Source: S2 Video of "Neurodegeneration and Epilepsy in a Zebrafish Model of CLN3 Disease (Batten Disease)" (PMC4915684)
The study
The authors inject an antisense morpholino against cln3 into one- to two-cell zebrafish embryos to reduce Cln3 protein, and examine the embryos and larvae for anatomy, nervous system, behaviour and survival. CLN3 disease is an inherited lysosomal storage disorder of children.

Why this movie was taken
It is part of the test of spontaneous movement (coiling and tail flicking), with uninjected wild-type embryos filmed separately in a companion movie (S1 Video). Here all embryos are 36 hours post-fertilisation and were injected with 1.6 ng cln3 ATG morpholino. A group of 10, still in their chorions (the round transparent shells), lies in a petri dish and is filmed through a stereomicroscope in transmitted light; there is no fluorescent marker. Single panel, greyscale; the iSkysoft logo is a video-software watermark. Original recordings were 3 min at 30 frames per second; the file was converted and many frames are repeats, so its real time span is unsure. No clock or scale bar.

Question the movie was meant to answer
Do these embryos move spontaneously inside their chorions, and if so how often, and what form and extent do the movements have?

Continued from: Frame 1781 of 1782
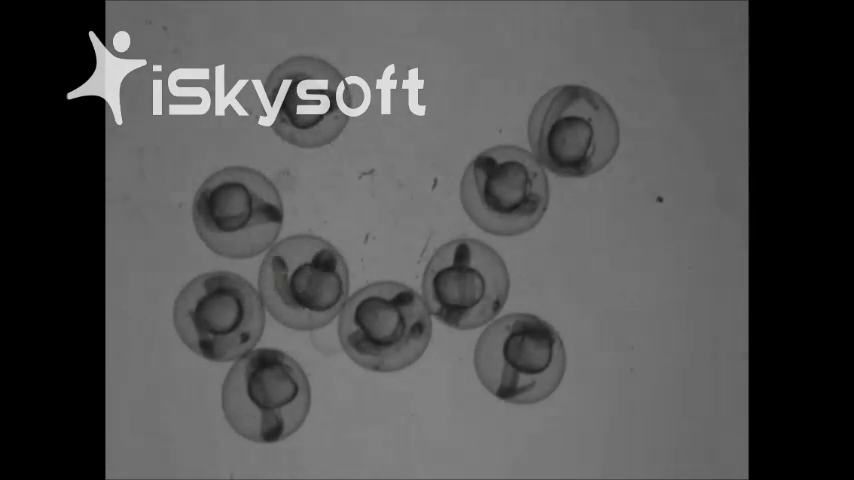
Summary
In zebrafish embryos, spinal motor neurons drive the axial muscle that bends the trunk; in other work, spontaneous coiling needs no brain input. Cln3 is a lysosomal and endosomal membrane protein, targeted here by a translation-blocking morpholino. I give frame numbers because repeated frames make real time unsure.

At frame 1 the ten morphants lay curled around their yolks. One had clearly contracted by frame 73, three by 213, the central embryo by 353, two more by 581, the lower-right embryo by 1005 and the uppermost left-hand embryo by 1449. A contraction typically drew the tail in against the yolk within a few frames and let it out over some 15 to 40; longer bouts added sweeps along the shell and whole-body turning. Every active embryo moved again after its first bout, some after very long rests. Four embryos moved in overlapping bouts at 1649–1709, and activity continued to 1781. Two left-hand embryos never clearly moved. The circuit and muscle thus remained excitable in most embryos, though the film does not show how much Cln3 remained.

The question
Yes, these embryos move inside their chorions: eight of ten clearly did. Frames 1 and 413 show the central embryo's changed posture; 1037 shows the lower-right embryo withdrawn, and 1449 the uppermost left-hand one refolded. Form and extent are fairly clear: movements range from a single tail draw-in and return to multi-bend bouts that turn the trunk and displace the yolk, sometimes with shell travel. Left-right alternation is unresolved.

Frequency can be given per film, not per minute. Counting movements separated by more than about 30 frames as separate bouts, the morphants made about 32: two to six in each active embryo, the top-right one being active longest. The wild-type film, of nearly equal frame count, shows five bouts in three of ten embryos, each also vigorous. If the two files share a time base, this morphant group moved about six times as often. One dish of each, and an uninjected rather than control-injected comparison, cannot assign the difference to Cln3 loss.

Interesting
1. The morphants moved more than the wild types, and two still siblings (compare frames 1 and 1781) are unremarkable when seven wild types were also still. Spinal circuits might be more excitable with less Cln3. Alternatively the embryos could be delayed: in other work coiling is most frequent near 20 hours and subsides from about 27 (PMC8492062), so younger embryos would move more. Injection or off-target effects are a third possibility; a later study using other cln3 morpholinos and mutants found no obvious developmental defects (PMC10776888). The difference between films is well supported, its cause is not. Control-injected siblings, staging by anatomy, mutants and motor nerve recordings would separate these.

2. Bouts overlapped in four embryos at 1649–1709, two of them in touching shells. When each embryo's bout times are shifted at random, overlaps this large are common, so chance is enough to explain them. Still siblings in contact also argue that touch alone is insufficient. Confidence in coupling is low; embryos filmed in separate wells would test it.

3. The tail snaps in and slides out slowly, usually to rest folded against the shell wall with a dark patch at the bend, and that posture can persist for hundreds of frames. The shell may set this resting fold, or muscle relaxation may be slow. I favour the first for the long holds; the second could still contribute to the slow return. Dechorionated wild types and morphants, filmed at high speed with muscle recordings, would distinguish them.

